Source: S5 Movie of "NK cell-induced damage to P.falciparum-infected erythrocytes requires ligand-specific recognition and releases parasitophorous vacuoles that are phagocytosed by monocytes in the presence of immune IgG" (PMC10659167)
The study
The authors mix primary human natural killer (NK) cells with human red blood cells infected by the malaria parasite Plasmodium falciparum, in the presence of antibody against red cells, and follow the red cells and the parasites inside them.

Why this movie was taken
It is one of two live examples made with a 3D7 parasite strain whose EXP2, a protein of the membrane of the parasitophorous vacuole (the compartment enclosing the parasite), is tagged with GFP (green). Infected red cells were labelled with eFluor 670 (red) and the membrane dye PKH26; the paper removed the PKH26 signal from the figure images, probably also here. Green over red can look yellow. NK cells are unstained and seen in transmitted light. Phalloidin-AF405 (blue), in the medium, binds F-actin in red cells whose membrane is permeable. Anti-red-cell IgG, 2 µg/ml. Single panel, confocal, 37°C, one frame per minute, clock 0 to 35 min. No scale bar is visible in the frames supplied.

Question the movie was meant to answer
What happens, over time, to infected red cells and to the vacuoles inside them when NK cells and antibody are present?

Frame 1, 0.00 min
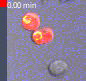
Two *Plasmodium falciparum*-infected red cells lie next to each other, both apparently intact, with an unstained cell, probably the NK cell, a short distance away and not touching them. Each parasite lives inside a vacuole within its host cell, so two membranes separate it from the medium: the vacuole membrane, where EXP2 forms a pore for nutrients and takes part in protein export, and the red cell membrane. EXP2-GFP outlines one vacuole in each cell, a nearly closed ring in the red cell nearer the NK cell and a smaller, less regular one in its neighbour. Vacuoles this large relative to the host suggest parasites past the early ring stage, though the stage is not certain here.

The eFluor 670 label, which largely marks intracellular protein, still fills both red cells, and phalloidin shows no clear accumulation on their actin skeletons, so their membranes are probably still sealed.

IgG should coat the red cells. In other work, NK cells bind such IgG through CD16 and release perforin and granzymes toward the target. The experiment asks whether that attack opens only the red cell, which loss of eFluor 670 and phalloidin entry would report, or also disrupts the vacuole, which a change in EXP2-GFP would show.

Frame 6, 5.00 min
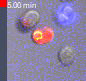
A second unstained cell, probably the NK cell doing the attacking, reaches the infected red cell farther from the first one. By 2 min this red cell deforms beside it, and by 4 min its projected area has halved and it has rounded up, while keeping both eFluor 670 and its EXP2-GFP ring. The host thus loses volume, or is squeezed or tilted, before any visible loss of its contents. One possible cause is calcium entry through perforin pores, which would open potassium channels and draw water out.

Between 4 and 5 min nearly all eFluor 670 and EXP2-GFP signal disappears. The NK cell now overlaps the target, the little eFluor 670 left is blurred, and phalloidin does not rise, so the pair has probably moved out of focus; lysis at this moment is not shown.

The neighbouring red cell keeps its label and vacuole ring. The first unstained cell crawls and changes shape without touching either target. A phalloidin-positive body lacking eFluor 670 lies close to the first target at 1 to 2 min, and one lies well away at 5 min. It is broader than the infected red cells and filled with phalloidin instead of rimmed by it, so it may be a dead white cell and not a lysed red cell; its history is unseen.

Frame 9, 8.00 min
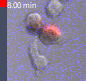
Probable NK cells now close in on the second infected red cell from more than one side. The one that had stayed apart flattens beside it by 6 to 7 min, and another comes up on the opposite side at 7 min but has drawn away by 8 min without clear attachment. The first target and the NK cell holding it also shift up against this red cell by 7 to 8 min, so that NK cell may come to reach both targets. Flattening fits CD16 gripping IgG on the red cell, though the receptor is not seen. The red cell narrows by 7 min but keeps its eFluor 670 and EXP2-GFP ring, so host and vacuole still look intact.

At 8 min the ring is gone and eFluor 670 survives only as a crescent along one side, while an unstained body, probably an NK cell, overlaps the rest. Phalloidin marks no actin shell and the crescent is blurred, so an NK cell pushing the target out of the focal plane is the simplest reading; lysis is not shown.

The first target's eFluor 670 brightens at 6 min before fading again, as expected of a cell moving through the focal plane. Phalloidin does not rise with it, so this host may still be sealed.

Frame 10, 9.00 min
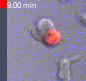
The second red cell is still holding its contents: eFluor 670, reduced to a crescent at 8 min, again fills most of a compact, rounded body. A lysed cell could not refill with labelled protein, so the crescent came from tilt, overlap or focus. Phalloidin still marks no actin shell, which agrees with a sealed membrane.

The vacuole is harder to judge. A mixed eFluor 670 and EXP2-GFP tint may remain in the middle of the cell, but no ring can be resolved, so the vacuole may be turned, out of focus or already altered.

A round unstained cell presses directly against this target. It is probably the NK cell that has held the first target since 2 min, because its position and rounded shape can be followed from there, which would give one NK cell a grip on both red cells. The thin-edged body beside it could be its spread margin or the first red cell out of focus. Other unstained cells lie apart, one elongated with a thin process. The second target has probably been gripped through IgG, but not yet opened.

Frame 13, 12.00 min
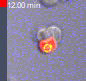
The second infected red cell and its parasite's vacuole are both still intact, about five minutes after NK cells first engaged it. EXP2-GFP again outlines a closed ring at 12 min, with a brighter patch on one side, perhaps a fold or extension of the vacuole membrane. A burst vacuole would be unlikely to re-form such a ring, so its absence since 8 min reflected focus or tilt. The first target's vanished ring is likewise weak evidence for rupture.

eFluor 670 fills the red cell strongly and phalloidin marks no actin shell, so no large breach is evident. Two rounded lobes without strong label now cap one side, and the red cell's surface rises to a point between them. The larger is probably the NK cell that arrived with the first target. The smaller lies on the side where that target was carried along, so it may be the first red cell out of focus, although a second NK cell cannot be excluded. This moulding suggests tight adhesion, consistent with IgG-CD16 binding; whether perforin has been released cannot be seen.

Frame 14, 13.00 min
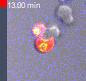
The first infected red cell is probably back in the focal plane, and its membrane now looks permeable. A body with patchy, pale eFluor 670 and a compact, very bright EXP2-GFP patch sits where the smaller unlabelled lobe capped the second target at 12 min. That lobe was therefore probably this red cell, although a newly arrived infected cell cannot be excluded. Phalloidin signal over its border rises above the surroundings, whereas the edges of sealed red cells stay below them, as expected if phalloidin had entered and bound the exposed actin. No such signal was present when this target was glimpsed at 6 min, so it probably opened during the unseen minutes since. EXP2-GFP forms a clump instead of a ring, so the vacuole may have collapsed or broken up, but a tilted or saturated vacuole could look similar.

The second red cell remains full of eFluor 670 and without a phalloidin shell, so it is probably still sealed. Its surface is hollowed beneath the remaining unstained lobe, probably an NK cell pressing in. Its EXP2-GFP ring is less regular, too small a change to call rupture. Another unstained cell has moved closer but does not touch it.

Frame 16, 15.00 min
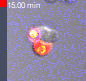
The two infected red cells now differ more clearly: the first probably has a permeable membrane, while the second still looks sealed. By 15 min a lilac-pink border surrounds much of the first cell, as expected if phalloidin had entered and bound its actin skeleton while some eFluor 670 remained. That residue could be protein still leaking out or held on the skeleton and membranes. Its EXP2-GFP has become a larger, rounder bright body, so the collapse or break-up I suggested at 13 min is less certain: a whole but turned or saturated vacuole would also fit.

The NK cell, as it probably is, spreads from a rounded lobe into a broad body touching both red cells, and flattens the second cell's hollowed face. IgG on both targets could support this double contact. The second cell keeps strong eFluor 670 and an irregular EXP2-GFP ring whose outline shifts from minute to minute, so adhesion alone has not visibly opened it. The other unstained cell moves away without engaging either target.

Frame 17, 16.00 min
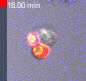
The second infected red cell rounds up within this minute while staying sealed: the face that the probable NK cell had flattened now bulges outward, yet eFluor 670 still fills the cell and phalloidin marks no actin shell. Its projected area does not grow, so swelling from early membrane damage is not supported. The NK cell may simply have eased its pressure, since its body also changes shape while still touching both targets, or the red cell may have turned. The EXP2-GFP outline opens into a larger, patchy ring, more consistent with a vacuole that has turned than with one that has ruptured.

In the first red cell, the mixed eFluor 670 and probable phalloidin border persists, so its membrane still looks permeable. Its EXP2-GFP now forms a compact round body with a slightly dimmer centre, which favours a whole vacuole over the collapse considered earlier. The host may therefore be breached while its vacuole still holds its shape, though this does not show that the vacuole is sealed.

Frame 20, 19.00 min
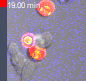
The first infected red cell now looks like a breached host enclosing a parasite vacuole that still holds its shape. From 17 min its mixed eFluor 670 and probable phalloidin border forms a nearly complete, rounded shell, as expected if phalloidin has reached actin all around the membrane skeleton. Inside, EXP2-GFP sharpens by 19 min into a round body with a bright rim and dimmer centre, which weakens the earlier idea of collapse. Pores too small to show could still have formed in the vacuole membrane.

The second cell keeps its eFluor 670 and shows no phalloidin shell despite continued NK contact. Its outward bulge reverses by 18 min as the probable NK cell hollows that face again, so shifting pressure explains the 16 min rounding better than swelling. Its EXP2-GFP ring is clear at 17 to 18 min and irregular at 19 min, probably because the vacuole turned.

More unstained cells, probably NK cells, crawl in beside this pair, while a third infected red cell, still rich in eFluor 670, drifts in untouched.

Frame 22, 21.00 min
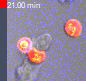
The breached host and its vacuole appear stable over these two minutes. The first infected red cell keeps its rounded shell of probable phalloidin and residual eFluor 670, while EXP2-GFP still outlines a compact body with a dimmer centre. An open red cell membrane has therefore not led to visible vacuole collapse, although small pores would not show.

The second red cell stays hollowed under the probable NK cell and keeps strong eFluor 670, so prolonged contact has still not visibly lysed it. The NK cell may have spent its granules on the first target, or may not have degranulated here; neither can be seen. Other probable NK cells gather nearby, and by 21 min one points a narrow process toward this cell.

The third infected cell drifts past the cluster without engaging, its eFluor 670 retained and EXP2-GFP patchy. Its edge is also faintly pale, so a slight pale rim alone, as on the second cell, is not evidence of permeability; the first cell's thick shell remains distinct.

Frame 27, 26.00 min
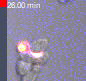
The second infected red cell lyses between 22 and 23 min, soon after another probable NK cell spreads up against its free side. Its eFluor 670 fill gives way within a minute to a thin, collapsed band, whose near-saturated signal suggests strong phalloidin binding to exposed actin with residual eFluor 670. The band is brighter in the EXP2-GFP channel than the first host's shell, so some vacuole membrane may be caught in it, though saturation could add to this. The red cell had withstood about 15 minutes of contact, so the newcomer may have delivered the perforin, though delayed release by the first NK cell is possible.

Much of the vacuole probably left its host. No ring is resolved in the band, while a faint spot beyond the new NK cell at 23 min becomes a compact body with EXP2-GFP and some eFluor 670 at 24 min, about half as wide as an intact red cell. By 26 min its label has nearly gone but a small granular body remains; a shift in focus is the simplest explanation, since NK cells are moving around it.

The first host's shell becomes ragged, while its EXP2-GFP body stays bright and compact. The passing third infected cell leaves the field unlysed.

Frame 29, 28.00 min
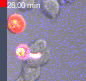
The two breached red cells persist as different kinds of remnant. The first regains a fuller, rounder shell of residual eFluor 670 and probable phalloidin, so its raggedness at 26 min was probably tilt or focus, not progressive fragmentation. Inside, EXP2-GFP goes from a solid bright body to a mottled one, with a darker, more eFluor 670-rich centre inside a broken bright rim by 28 min. This favours a vacuole still enclosing its parasite more than ten minutes after the host became leaky, though gaps in the rim could be saturation, focus or early damage.

The second host stays a dense band, bright in all the labels, trapped between probable NK cells, with no vacuole ring. The small granular body, possibly its released vacuole, can no longer be followed as the NK cells below rearrange, so its fate is open.

At 28 min an infected red cell appears away from the cluster. It is probably a fourth cell and not the third returning: it enters from the opposite side to the one by which the third left, looks about a fifth larger and has weaker EXP2-GFP, in patches. Its even eFluor 670 fill suggests a sealed membrane despite a pale rim.

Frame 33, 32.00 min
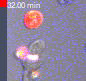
The body probably shed by the second host still carries label. A small body with EXP2-GFP and eFluor 670 reappears beside the lower NK cells at 30 min, dims at 31 min and brightens by 32 min, so its label comes and goes with focus instead of being lost for good. It could be the released vacuole with its parasite or a membrane fragment; no ring is resolved, and its identity across the gap is inferred.

In the first breached host, the EXP2-GFP body loses brightness and definition from about 30 min, leaving a smaller spot in a mottled mix of residual eFluor 670 and probable phalloidin. Delayed vacuole damage could do this, but so could rotation, focus or bleaching.

Two probable NK cells still hold the second host's collapsed remnant. Another comes close to the newly arrived infected cell, probably the fourth seen, at 29 min but moves on, and that cell keeps its eFluor 670: brief proximity, even with antibody present, has not led to visible killing.

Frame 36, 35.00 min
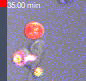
The vacuoles of both breached hosts probably outlast their red cells, at least in shape. The small body beside the lower NK cells rounds up by 33 to 34 min, with EXP2-GFP around a more eFluor 670-rich centre and no thick phalloidin shell. It is about half as wide as an intact red cell, close to the EXP2-GFP ring inside the second cell at the start. This supports a vacuole, probably still holding its parasite, that has left that red cell's skeleton, although the link remains inferred.

In the first host, EXP2-GFP is faint and diffuse at 33 to 34 min, then at 35 min forms a compact, ring-like body about as bright as at 28 min, inside a rounded shell of residual eFluor 670 and probable phalloidin. The weakening from 30 min was therefore probably rotation or focus, not vacuole break-up or bleaching. Small pores and parasite survival remain unresolved.

The second host's collapsed remnant stays held by NK cells. The probable fourth infected cell drifts until it nearly or just touches the upper one by 35 min, still rich in eFluor 670 and apparently sealed; no killing of it is seen. A pale, patchy body with an eFluor 670 spot shows briefly at the edge of the field at 34 min, perhaps debris of another lysed red cell.

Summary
Anti-red-cell IgG should coat infected red cells, and in other work NK cells bind such IgG through CD16, degranulate and lyse the red cell (PMC6019063). The receptor and granules are not visible here, and the unstained crawling cells are only probably NK cells. At 0 min two infected red cells retain eFluor 670 and an EXP2-GFP-outlined vacuole. An NK cell reaches the first by 2 min, and that red cell rounds up, its projected area halving by 4 min. Focus changes hide when it opens: at 6 min no phalloidin is seen on it, but from 13 min probable phalloidin and residual eFluor 670 border it, forming a nearly complete shell by 17 to 19 min. NK cells engage the second red cell from 6 to 7 min, one of them probably the cell already holding the first. They repeatedly deform it, yet it keeps its contents until 22 to 23 min, when it collapses soon after another NK cell spreads against it. A small EXP2-GFP body, probably its vacuole, then appears nearby. At 35 min the first host still encloses an EXP2-GFP ring. Two other infected cells, one passing at 17 to 22 min and another arriving at 28 min, show no lysis while in view.

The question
The movie answers the question partly. With NK cells and antibody present, infected red cells become leaky at different times: the first between 6 and 13 min, if its identity holds across the focus gap, and the second between 22 and 23 min. Their vacuoles probably outlast them in shape. The first stays inside its breached host (19, 28 and 35 min); the second probably separates from its host (24, 30 to 35 min), though focus gaps make its identity inferred. Temporary losses of ring signal were mostly rotation or focus: in the first host EXP2-GFP nearly vanishes at 33 to 34 min and is back to its 28 min brightness at 35 min. The movie cannot exclude small vacuole pores or show parasite survival, and without controls it cannot prove that NK cells or antibody caused the lysis.

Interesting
1. The second red cell withstands about 15 minutes of contact, then lyses within a minute of a newcomer spreading against it. Killing may need repeated hits or an NK cell with unspent granules; cytotoxic T cells can kill tumour cells by adding up sublethal hits (PMC8410835). Timing is clear, cause uncertain. Imaging CD107a exposure or labelled granules, and comparing single with multiple contacts, would test this.

2. The two hosts leave different remnants: a rounded shell keeping its vacuole, and a dense band with no resolved ring. Mechanical squeezing between NK cells may expel the vacuole through a large breach. The difference in shape is clear, but the band is bright in every label, so some vacuole membrane could remain in it; the mechanism is a guess. Three-dimensional imaging with a skeleton marker, and perforin alone versus intact NK cells, would help.

3. The probable free vacuole has an eFluor 670-rich centre at 33 to 35 min. The dye binds cellular proteins through their amines (PMC6019063), so it may have labelled the parasite directly; labelled host protein could also be trapped in a sealed vacuole or lie inside the parasite after it ingested host cytoplasm. The centre is therefore not evidence by itself that the vacuole is sealed. A parasite membrane marker, a vacuole-impermeant dye and regrowth of recovered parasites would distinguish these.

